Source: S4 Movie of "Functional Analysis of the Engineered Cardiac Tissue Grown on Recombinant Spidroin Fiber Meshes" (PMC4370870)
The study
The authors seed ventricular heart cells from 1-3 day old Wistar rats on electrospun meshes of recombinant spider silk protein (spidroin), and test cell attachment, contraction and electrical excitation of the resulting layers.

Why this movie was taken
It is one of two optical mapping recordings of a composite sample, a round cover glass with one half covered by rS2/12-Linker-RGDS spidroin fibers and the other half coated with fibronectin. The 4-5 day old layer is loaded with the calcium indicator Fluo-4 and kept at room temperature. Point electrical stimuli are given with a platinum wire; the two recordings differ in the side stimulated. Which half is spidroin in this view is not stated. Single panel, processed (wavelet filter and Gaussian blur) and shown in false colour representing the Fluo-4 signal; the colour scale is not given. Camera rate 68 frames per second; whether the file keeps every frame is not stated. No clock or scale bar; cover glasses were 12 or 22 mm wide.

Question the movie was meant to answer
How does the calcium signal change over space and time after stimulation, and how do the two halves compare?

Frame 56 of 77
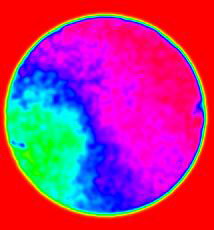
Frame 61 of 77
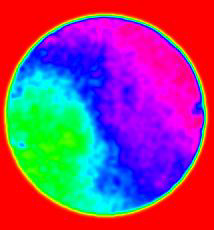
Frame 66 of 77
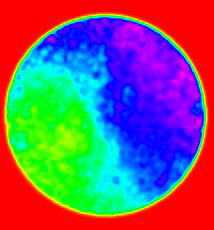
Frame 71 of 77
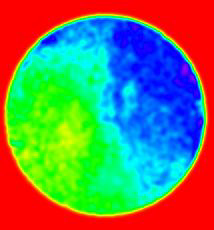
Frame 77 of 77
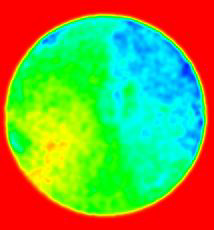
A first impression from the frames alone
Calcium recovers more slowly beyond the seam although cells on its two sides rise together. Frames: cells on either side of the seam on the lagging flank fill in almost together (46-53) and reach similar displayed levels. The near side then falls first, leaving a sharp stationary step that survives to the end. Known: Fluo-4 decay reflects SERCA and sodium-calcium exchange and outlasts the action potential. Inference: the half beyond the seam has slower calcium removal or a longer action potential. My notes record that the companion recording shows the longer transient on the same half although it is excited first there. A support-dependent calcium transient would go beyond showing that both supports conduct.

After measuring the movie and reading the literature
Heart-cell calcium falls faster on spider-silk half
In both recordings of what appears to be one rat heart-cell sheet, half on spider-silk fibres and half on fibronectin, the displayed calcium signal of a beat falls somewhat faster on the silk side of the border, whichever side the beat starts from; the cause is untested.

First, what cannot be tested: these files hold one filtered beat in each direction, apparently from one cover glass. Replicates, raw brightness, voltage and motion block are missing, so cause and mechanism stay open.

When a beat crosses this heart-cell sheet, calcium signal rises and then drains away. The first reader saw cells on both sides of the seam light up nearly together, then one side drain sooner. That holds at the top of the seam, where half-rise differs by under one frame and the 80-to-60% fall takes 5.9-6.5 frames on one side and 8.1-9.1 on the other. Nearer the centre the sides differ by up to three frames in rise. Fig. 7 supplies the labels: faster is spidroin, slower is fibronectin.

The apparent decay constant along the seam is 23.5 against 29.7 frames, with fibronectin slower in 9 of 9 blocks, two only slightly. Comparing pixels that rose at the same time keeps the difference in 6 of 6 bins. In the companion recording the wave runs the other way, fibronectin is excited first, and it is still slower: 14.3 against 16.7, 9 of 9 blocks. Late activation cannot explain that.

Several measurements trim the claim. The resting level differs across the seam; forcing one baseline cuts the gaps to 18% and 9%, in 8 of 9 and 7 of 9 blocks, with the lowest blocks reversed. In the companion some off-seam gradients are then as large, though of opposite sign, and one of three matched bins is tied. Main-movie whole-transient duration is no better than filter ripple, which pulses about every eight frames. Decay constants differ more between movies than between sides, so they are not absolute.

The best reading is a modest real difference in the fluorescence of this specimen. Faster calcium removal or a shorter action potential on silk fibres would fit. So would dye loading, cell mix or motion; no motion blocker is mentioned.

The paper measures conduction and capture and never mentions recovery, although its space-time plots contain it. Faster Fluo-4 decay on nanofibres than on flat plates is already known in human stem-cell cardiomyocytes (PMC4437999). What remains is a side-by-side step inside one coupled rat layer on spidroin, with slower conduction but faster recovery: an unreported new case of a known kind. Voltage and calcium mapping on several unfiltered composite samples, with blebbistatin and a ratiometric dye, would settle it.

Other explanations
1. Dye loading or indicator buffering: more Fluo-4 in cells on fibronectin would slow apparent decay. Raw intensity is not available; nothing measured excludes it. About 25%.
2. Cell composition, number or thickness. For: about 10% fewer cells adhere to this fibre; conduction is slower there. A support effect, but not direct signalling. Untested. About 25%, overlapping the main reading.
3. Motion: no motion blocker is mentioned. Against: one sign over most of both halves. Untested. About 10%.
4. Baseline or normalisation. For: baseline is higher on the left in both strips (0.132/0.095; 0.177/0.144), and a common baseline shrinks the effect. Against: plain 0.80-to-0.55 fall times still differ, 11.0 vs 13.0 and 7.4 vs 8.0 frames. Explains part; as whole cause about 12%.
5. Temporal filter. For: S4 change peaks about every 8 frames, as a 3-level wavelet would give, with banded rise-time maps. Against as cause: bands follow the wavefront; pixels matched for half-rise still differ; S3 lacks the bands. About 7%.
6. Later activation or direction. Against: right is late in S4, early in S3, slower in both; matched bins. About 3%.
7. Peak clipping. Against: the hue 0.80-0.55 measure starts below it. About 3%.
8. Light blur or spread of activation within pixels on the slow half would lengthen the spidroin transient: wrong sign.

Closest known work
NEAREST: PMC4437999 (opened, passages). Fluo-4 transients of human iPSC cardiomyocytes paced at 0.5 Hz decay significantly faster on aligned PLGA nanofibres (n=14) than on flat plates (n=10), time to peak similar. Same direction. Left as new: neonatal rat, random spidroin fibres, both supports inside one coupled layer with a step at the seam; one specimen only.
PMC9377449 (opened, passages): PCL nanofibre scaffolds raise transient amplitude and Vmax in iPSC cardiomyocytes; no decay comparison in the passages returned.
PMC4452796 (opened, passages): neonatal rat monolayers on PDMS or glass; activation sites and reentry differ; no decay comparison in the passages returned. It cites Galie et al. 2013 (not opened) for calcium transient shape and substrate.
PMC6695920 (abstract opening only): hiPSC-CM calcium handling on biomimetic substrates.
No spidroin paper on calcium recovery appeared in the searches made.

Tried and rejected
- Whole-transient duration in S4 as main measure: filter bands give equal steps off the seam.
- First S4 mask off-centre; redone.
- Baseline difference as full cause: common baseline shrinks but does not remove the effect.
- Unequal activation time as cause: matched bins keep it.
- S3 peak clipping as cause: measures below the clip keep it.
- Local pattern repeating between movies: 70% duration maps correlate 0.60 overall but 0.2-0.3 within each half.
- Unclipped-only S3 pixels: one row block of 30 px, 25.8 vs 27.1 frames; too few.
- Last literature search refused, budget spent.

